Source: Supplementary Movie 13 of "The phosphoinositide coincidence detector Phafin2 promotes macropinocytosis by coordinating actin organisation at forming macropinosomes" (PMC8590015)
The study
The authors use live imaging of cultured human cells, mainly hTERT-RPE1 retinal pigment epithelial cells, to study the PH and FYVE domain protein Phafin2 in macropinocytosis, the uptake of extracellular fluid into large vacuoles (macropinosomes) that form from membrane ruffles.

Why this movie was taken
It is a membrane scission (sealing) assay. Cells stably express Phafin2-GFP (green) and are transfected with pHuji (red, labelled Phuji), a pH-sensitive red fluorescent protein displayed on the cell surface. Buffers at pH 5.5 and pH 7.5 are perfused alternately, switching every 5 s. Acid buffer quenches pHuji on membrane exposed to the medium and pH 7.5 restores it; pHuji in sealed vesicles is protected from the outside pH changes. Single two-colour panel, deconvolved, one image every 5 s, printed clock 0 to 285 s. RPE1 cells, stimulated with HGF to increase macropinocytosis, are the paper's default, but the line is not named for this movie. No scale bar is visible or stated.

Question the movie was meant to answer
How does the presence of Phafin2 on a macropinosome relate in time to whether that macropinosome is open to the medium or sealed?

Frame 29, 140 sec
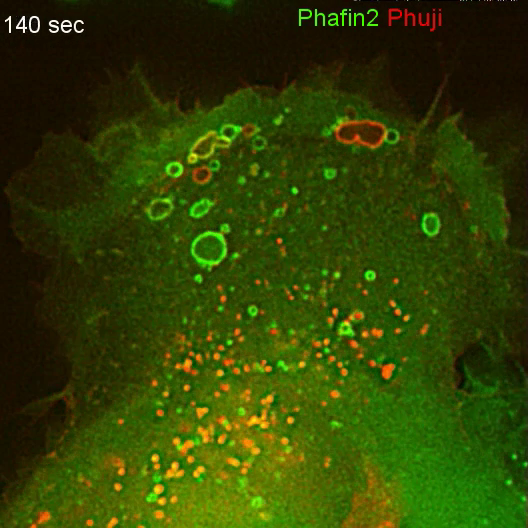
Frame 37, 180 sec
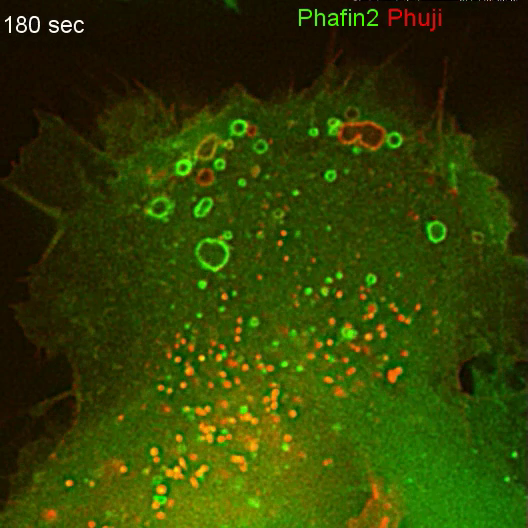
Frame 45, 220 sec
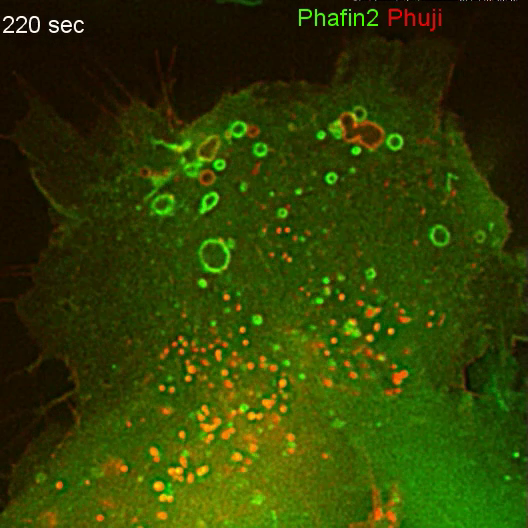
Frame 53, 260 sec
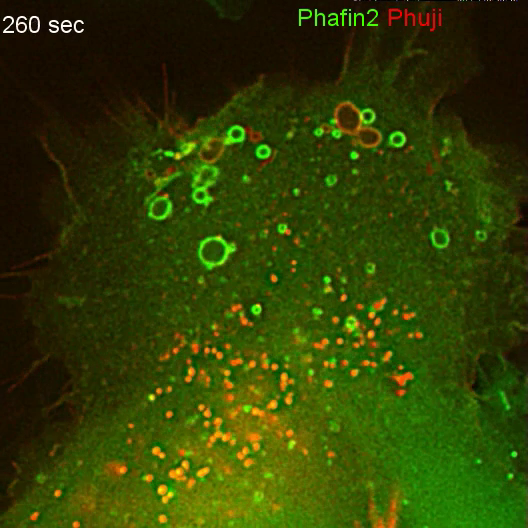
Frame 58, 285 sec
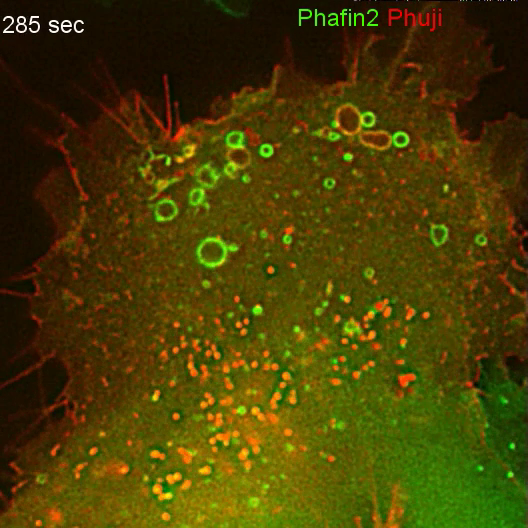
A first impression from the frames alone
A bright sealed vacuole loses its pHuji signal almost at once when it probably fuses with a coated, pHuji-poor one. Seen: at 235 s the round vacuole is still strongly pHuji-positive and touches a Phafin2 ring. At 240 s both are replaced by one larger, weakly coated ring with little pHuji, which is Phafin2-rich by 260 s. The vacuole had resisted acid pulses for more than 3 min. The earlier probable fusion at 100 s also gave a mixed rim that became Phafin2-dominant, but more slowly. Inference: spreading over a larger membrane would dilute pHuji only partly, so the coated partner's lumen may have been acidic and quenched pHuji when contents mixed. Fusion with a mature neighbour would then be a shortcut to both a coat and a low pH, bypassing the vacuole's own maturation.

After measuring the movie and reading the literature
Fusing vacuoles mostly dilute their red dye
In one merger of a red swallowed-fluid vacuole with a green-coated neighbour, the rim dims within five seconds but the total red light barely changes, so spreading of the dye over the combined membrane explains most of the dimming and a sudden jump in acidity is not needed.

First, the limits: the tests that would decide the cause (a pH-insensitive surface tag, a luminal marker, bafilomycin) cannot be run here, and this is one event.

A vacuole sealed off from the surface carries pHuji on its rim. The first reader saw one, resistant to acid pulses for over three minutes, touch a Phafin2-coated ring at 235 s and be replaced by a larger, dimmer ring at 240 s. The proposal was that the partner's acid lumen quenched pHuji.

The merger is there. The vacuole was sealed: its rim was equally bright above background in acid and neutral frames.

A step loss of total red is not there. The rim dims from 65-68 to 38-44, but the partners were of similar size and the second carried little red, so mixing alone predicts 44-50. Summed red changes by a factor of 0.92-0.93, against 0.93 +/- 0.08 without fusion. A loss above roughly 25-30% would have shown. An earlier merger at 100 s also shows no step loss: 2 of 2.

In Supplementary Movie 1, a MyrPalm-mCherry vacuole merges with a Phafin2-bright vesicle in one frame and its rim dims similarly (66 to 48). That marker faces the cytosol and is hardly pH-sensitive (established knowledge). Summed red there also fell by 17%, so it supports the look of dilution, not strict conservation. Movie 10 showed no merger in the frames sampled.

Three results go against a pure dilution account. The rim is 12-18% lower than predicted. Bleed-corrected red falls further after 250 s, though raw red holds until 270 s. The earlier merger was also lower by 120 s. Further fusion, sorting, focus or slow acidification could each do this; the movie cannot tell.

The rim does become Phafin2-rich (52 to 100), but total green is flat and a small bright ring merges at 255 s, so delivery by a neighbour is the simpler reading.

The paper already reports that second-phase macropinosomes fuse readily (Fig. 1f). Its pHuji figures, Fig. 5k,l and S4a, only time sealing. Maturation by fusion is published in Dictyostelium (PMC8980073).

I conclude: ordinary second-phase fusion, with most of the 5 s dimming from dilution of the label (0.78). The proposed instant acid shortcut is not supported; a slower pH fall is untested.

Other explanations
1. Instant acidification from the partner's lumen as the main cause of the step. Probability 0.07. Against: total red at the step and a similar look with a pH-insensitive marker. pHuji's pKa near 7.7 is from memory; on that value pH 7.5 to 7.0 would leave about 39% (calculation), which is excluded. About 0.1-0.15 unit is not excluded (inference).
2. Slower acidification over 10-40 s after fusion. Probability 0.15 that it contributes; this can hold together with the best explanation. For: bleed-corrected fall after 250 s and a later fall in the earlier merger. Against: raw rim red is nearly steady to 270 s (38, 41, 34, 36 in acid frames); the probable fusion at 255 s would dilute pHuji again; sorting into tubules and loss of focus are open.
3. Overlap or loss of focus without fusion. Probability 0.06. Against: one continuous mixed rim and no second ring up to 285 s. For: single plane, and the partner looked irregular before the event.
4. Re-opening to acid medium. Probability 0.01: the ring stays red in acid frames 49-55.
5. Bleaching, scaling or saturation. Below 0.01 for the step: background steady, no red saturation; an unfused neighbour's rim went 69 to 74 and a Phafin2 ring 34 to 34.

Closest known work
Nearest: PMC8590015 (source, opened): same cells, second-phase macropinosomes fuse readily, counted over 53. Different: membrane cargo is not followed through a fusion.
PMC8980073 (opened at passages): in Dictyostelium, early macropinosomes fuse with Rab7-marked late ones and gain DQ-BSA signal, with a similar look in HT1080 cells. This is the known form of 'maturation by fusion'. Different: Rab markers and cargo, no pHuji.
PMC9203271 (opened at passages): macrophage macropinosomes acidify over minutes and probably receive transporters by fusion; no single-fusion pH step in those passages.
PMC8325962 (opened at passages): Phafin2 and JIP4 tubules on RPE1 macropinosomes, refusion with the plasma membrane; no fusion-driven acidification in those passages.
PMC7194439 (title and opening only): incoming EGF vesicles fuse with pre-existing EEA1 vesicles.
Left as new: only a two-event illustration that surface pHuji is diluted at fusion.

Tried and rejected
Instant luminal quench: no step loss in 2 of 2 pHuji mergers, with sensitivity test. Re-opening: rejected. De novo Phafin2 surge: not needed, total green flat and a bright ring merges at 255 s. Bleed-through as the only source of the fused ring's red at 240 s: 0.2 of green leaves 27 above background; by 280 s it could explain nearly all. A pooled measure with a moving exclusion mask gave a 14% fall; dropped because mask area changed. The fixed mask after 250 s was dropped because the ring leaves it. The upper-vacuole sum alternated with background, so only same-phase comparisons were used. The tracker on the largest ring failed and was not used.

